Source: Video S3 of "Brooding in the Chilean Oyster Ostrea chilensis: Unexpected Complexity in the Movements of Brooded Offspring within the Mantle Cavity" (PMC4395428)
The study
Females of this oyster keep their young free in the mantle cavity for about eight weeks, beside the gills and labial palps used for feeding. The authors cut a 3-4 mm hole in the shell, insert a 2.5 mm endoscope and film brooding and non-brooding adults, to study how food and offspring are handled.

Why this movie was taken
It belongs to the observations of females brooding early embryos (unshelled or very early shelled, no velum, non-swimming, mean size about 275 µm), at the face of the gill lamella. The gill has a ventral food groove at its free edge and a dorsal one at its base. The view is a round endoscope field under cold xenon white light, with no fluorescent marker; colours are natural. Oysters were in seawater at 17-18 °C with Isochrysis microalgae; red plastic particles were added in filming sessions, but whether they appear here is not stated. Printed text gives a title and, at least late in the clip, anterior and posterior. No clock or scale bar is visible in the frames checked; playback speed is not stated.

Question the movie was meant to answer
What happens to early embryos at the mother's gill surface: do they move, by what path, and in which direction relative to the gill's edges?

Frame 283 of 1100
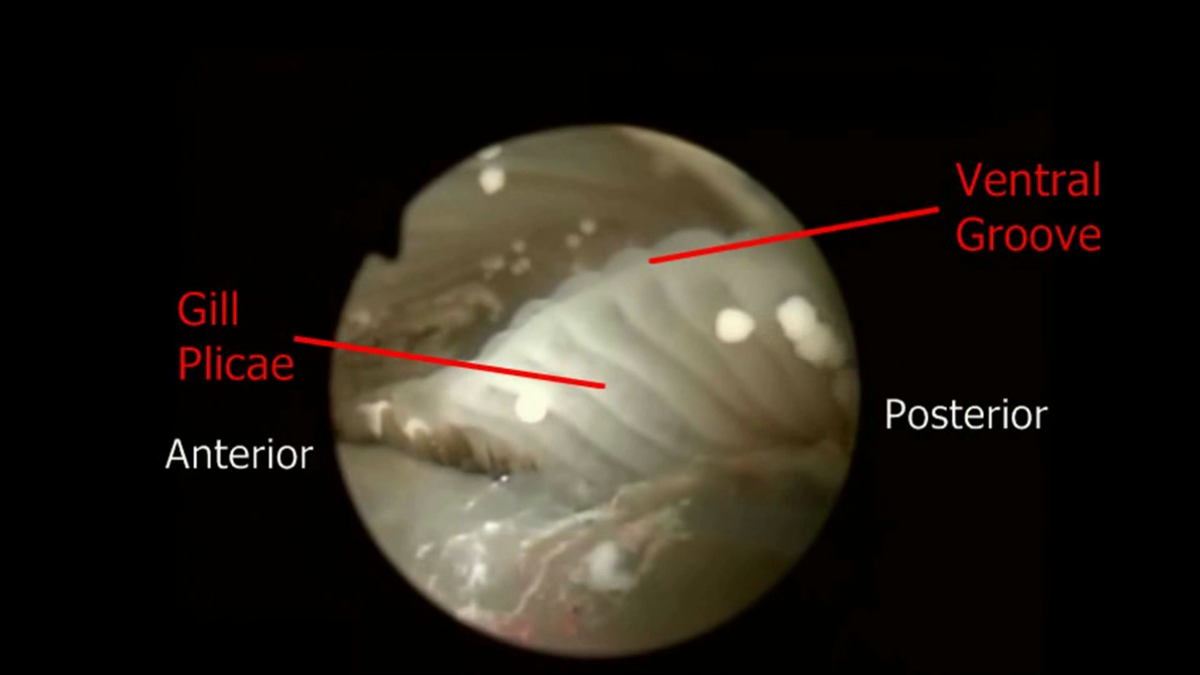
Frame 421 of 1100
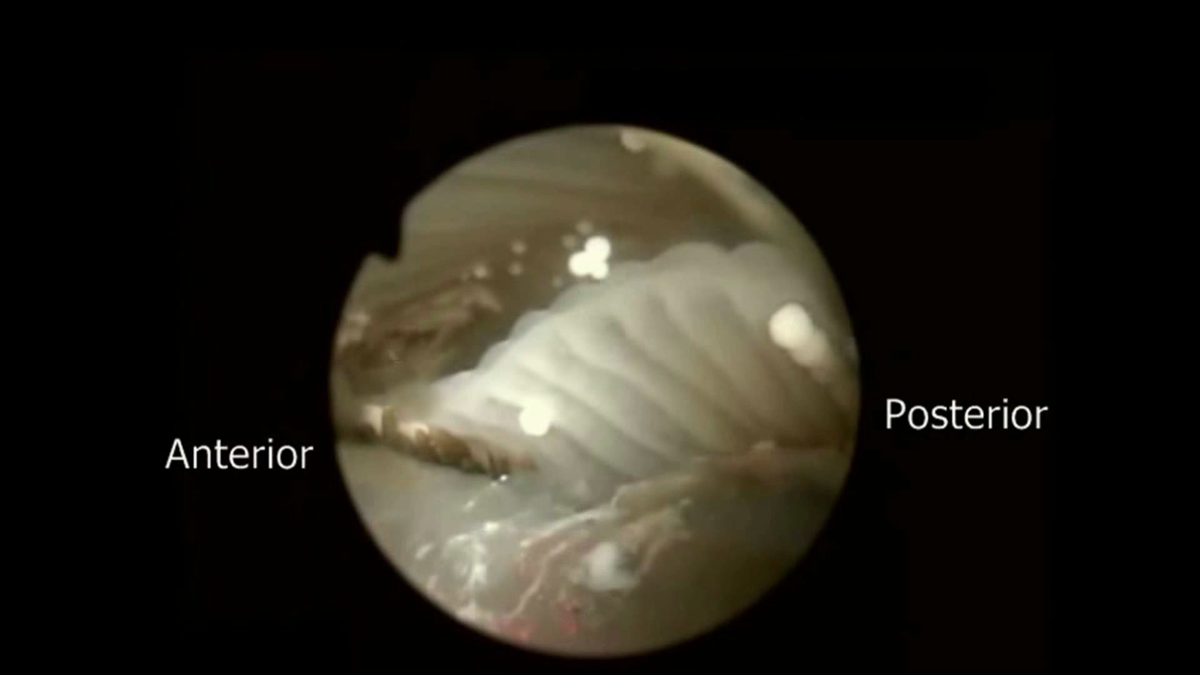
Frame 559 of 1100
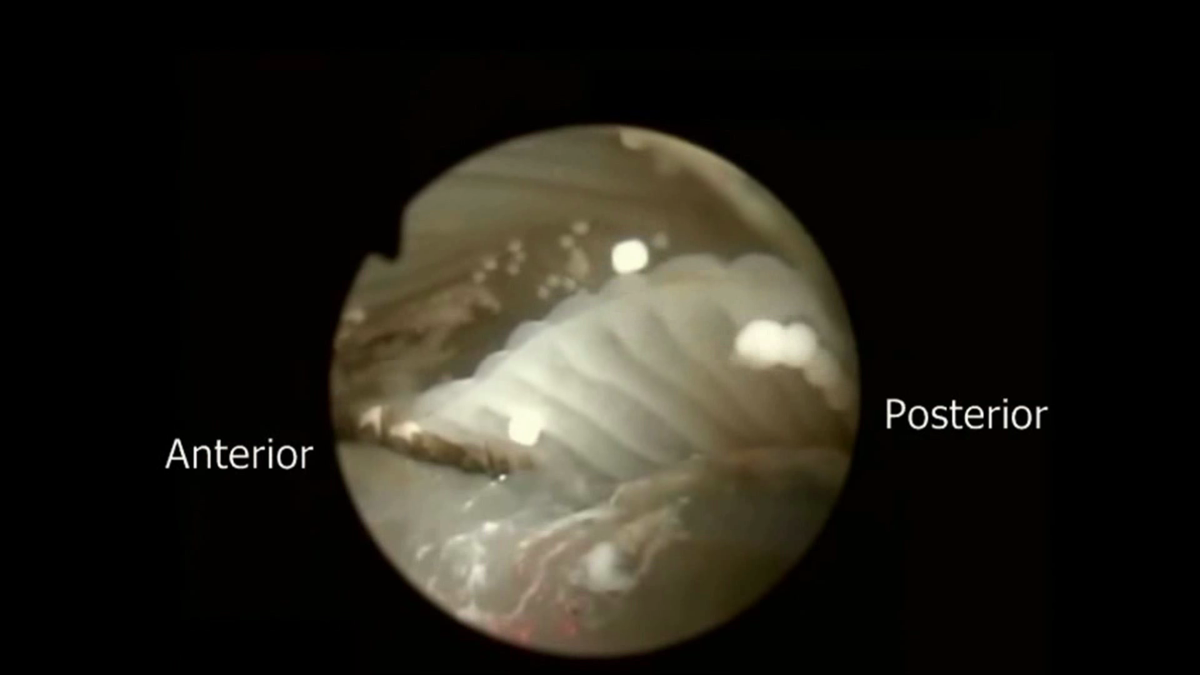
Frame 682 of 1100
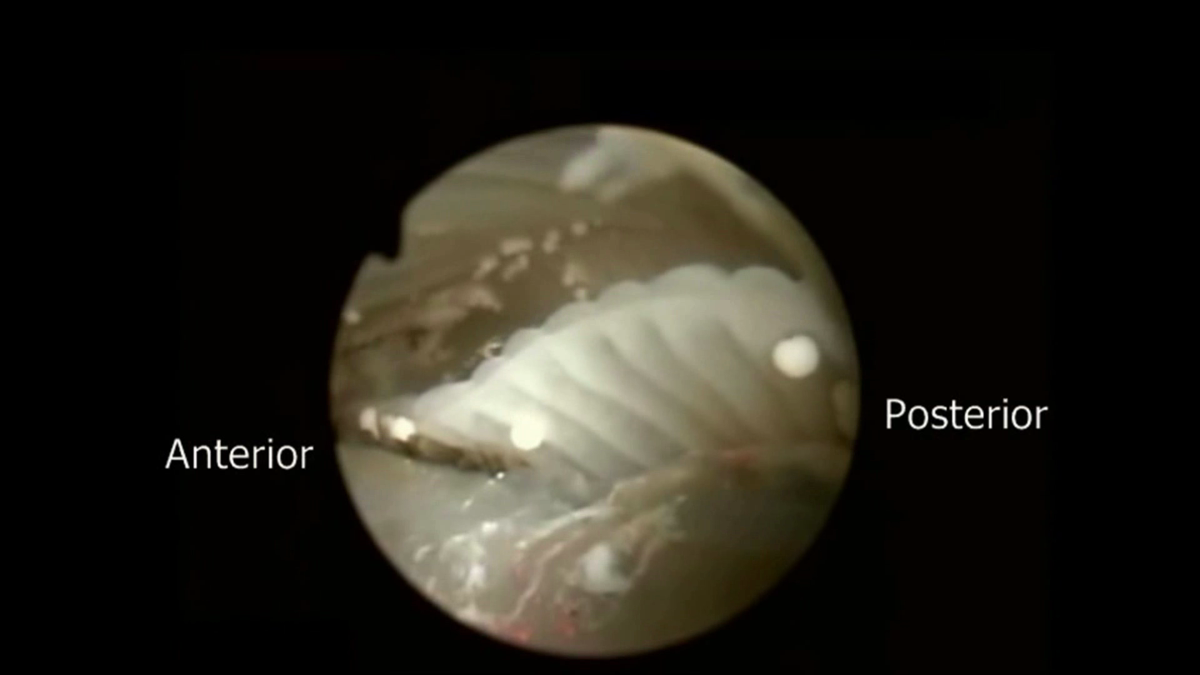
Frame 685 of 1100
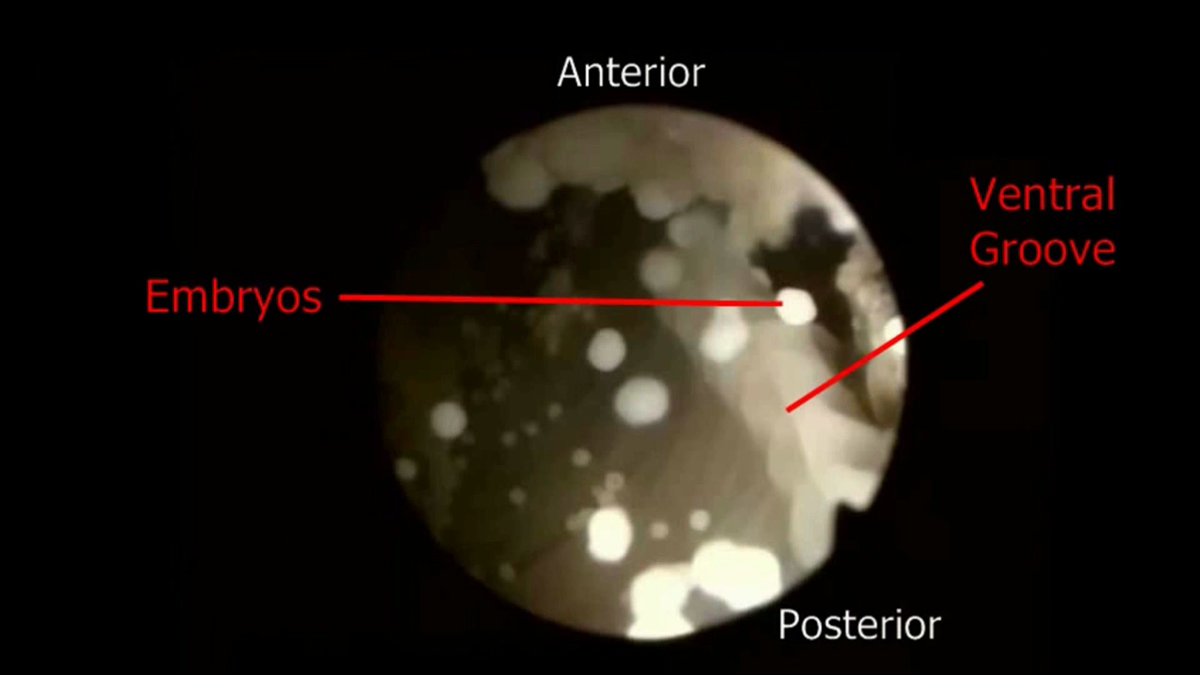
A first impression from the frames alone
One fixed station on the gill face is occupied by a succession of embryos. In every sampled frame from 189 to 682, an embryo or the three-lobed body sits at almost the same place, shifting only slightly as the gill itself shifts. The occupants change: a single embryo, the three-lobed body and then further singles, each followed by the next from the queue behind. The last one stays from about 597 to 682. Embryos appear to halt here and then leave fast, so the gill seems to meter release rather than carry them at a steady rate. A mucus anchor, a fold, or a stagnation point where two currents meet could do this. The notes describe waiting embryos but not that the stopping place is fixed.

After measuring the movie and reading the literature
Oyster embryos pause at one gill spot
In one clip, eleven brooded oyster embryos or clumps climb one furrow of the mother's gill and pause in turn at the same spot, near the furrow's upper end, before coming away; in the one other furrow measured, they passed without pausing.

Brooded embryos of this oyster travel over their mother's gill. The first reader saw them stop, one after another, at one place. At the first filming site this is right, and it starts at frame 171. Eleven occupants and ten handovers follow up to the cut after 681, with the place never empty and stays of 16 to about 120 frames. Two handovers are uncertain because embryos overlap.

It does not generalise on this evidence. In the one other groove I measured, at site 3 of the same movie, embryos rise and leave with no held position. So the count is one groove of two. Four other movies gave no repeat, and none is a clean test.

The reader's refuting test was whether the place belongs to the endoscope. The gill edge shifted 33 px while foreground tissue hardly moved. The place followed the edge with slope about 1 and r about 0.85, and its scatter halved in gill coordinates. It belongs to the gill. It is not strictly fixed: occupants creep 10-20 px before they go.

What is there? Before the first arrival, the groove ends in a dark rounded pit below the gill margin, and neighbouring grooves end alike. The station lies 7-16 px beneath that pit, less than half an embryo. I infer that embryos run out of trough, lodge and are carried off. This cause is untested: no tracer, stain or anatomy exists at the spot, and a flow stagnation point would look the same. Slow brightening of the first occupant and foreshortening leave some room for a projection effect. Leavers brighten and drift anteriorly, and at least one sinks to the gill base.

Does the gill meter release? Nothing requires it. Nine of ten handovers had a follower in contact just before, but contact was present in 145 of 256 samples and the association is not significant (0.10). The last occupant was touched for about 60 frames and stayed. Neither metering nor pushing is established.

The paper already reports the groove route, loss of contact near the ventral groove, the fall and the restart, and blames inhalant flow; Fig 9 draws a clump below the margin. In the passages and Figs 8-10 I read, it gives no fixed halting place, dwell or turnover. What remains new is a small anatomical detail of a reported cycle, seen at a single groove.

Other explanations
1. Stagnation point where upward ciliary drive meets inhalant water: also fixed to the gill, also fits sudden departure. Untested; may act together with the groove end. 0.22.

2. Projection effect (motion toward the lens at a crest looks like a halt): the spot follows the gill, and the last occupant held nearly constant brightness for about 100 frames, against this. The first occupant did brighten slowly, and the queue is foreshortened, so a contribution remains. 0.1.

3. Mucus anchor: brief bridges at 273-275 could be mucus or bloom of saturated pixels; no strand resolved. 0.08.

4. Maternal metering: dwells of 16 to 120 frames show no regular rhythm; not needed, not excluded. 0.05.

Release trigger: 9 of 10 handovers had a follower in contact within the three preceding kept samples, but contact was present in 145 of 256 samples; circular-shift probability 0.10. The tenth (339) had none by this measure. The last occupant had contact for about 60 frames and stayed.

Chance sampling of steady transport is rejected for site 1 and is what site 3 shows.

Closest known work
PMC4395428 (source, opened) is the nearest: same groove route, loss of contact below the VFG, fall and restart. Left as new: at one groove, the halt at a gill-fixed spot, its dwell times and its turnover. Six searches gave no other paper on dwell at groove ends of a plicate gill. PMC8790370 (suspension-feeder review) and PMC10127303 (golden mussel gill cilia) were seen only as search openings, not opened. Older oyster-gill and Ostrea endoscopy papers cited by the source were not read, so absence in print is weakly tested.

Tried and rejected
Template tracking of posterior gill patches lost lock once embryos covered them (scores near 0.3); gill-edge tracking used instead. A whole-stack filter ran out of memory. The blob finder always returns a maximum, so its 'occupied' result before 171 is false; occupancy rests on the column kymograph, the intensity step at 171 and a check. Follower-contact trigger: not significant (0.10), with some handovers dated late, for example 339 where frames show release near 331. No conversion to seconds: playback speed unknown. Not run: flow mapping at the spot (no tracer there), dwell at other site-1 grooves (no embryo traffic in them).

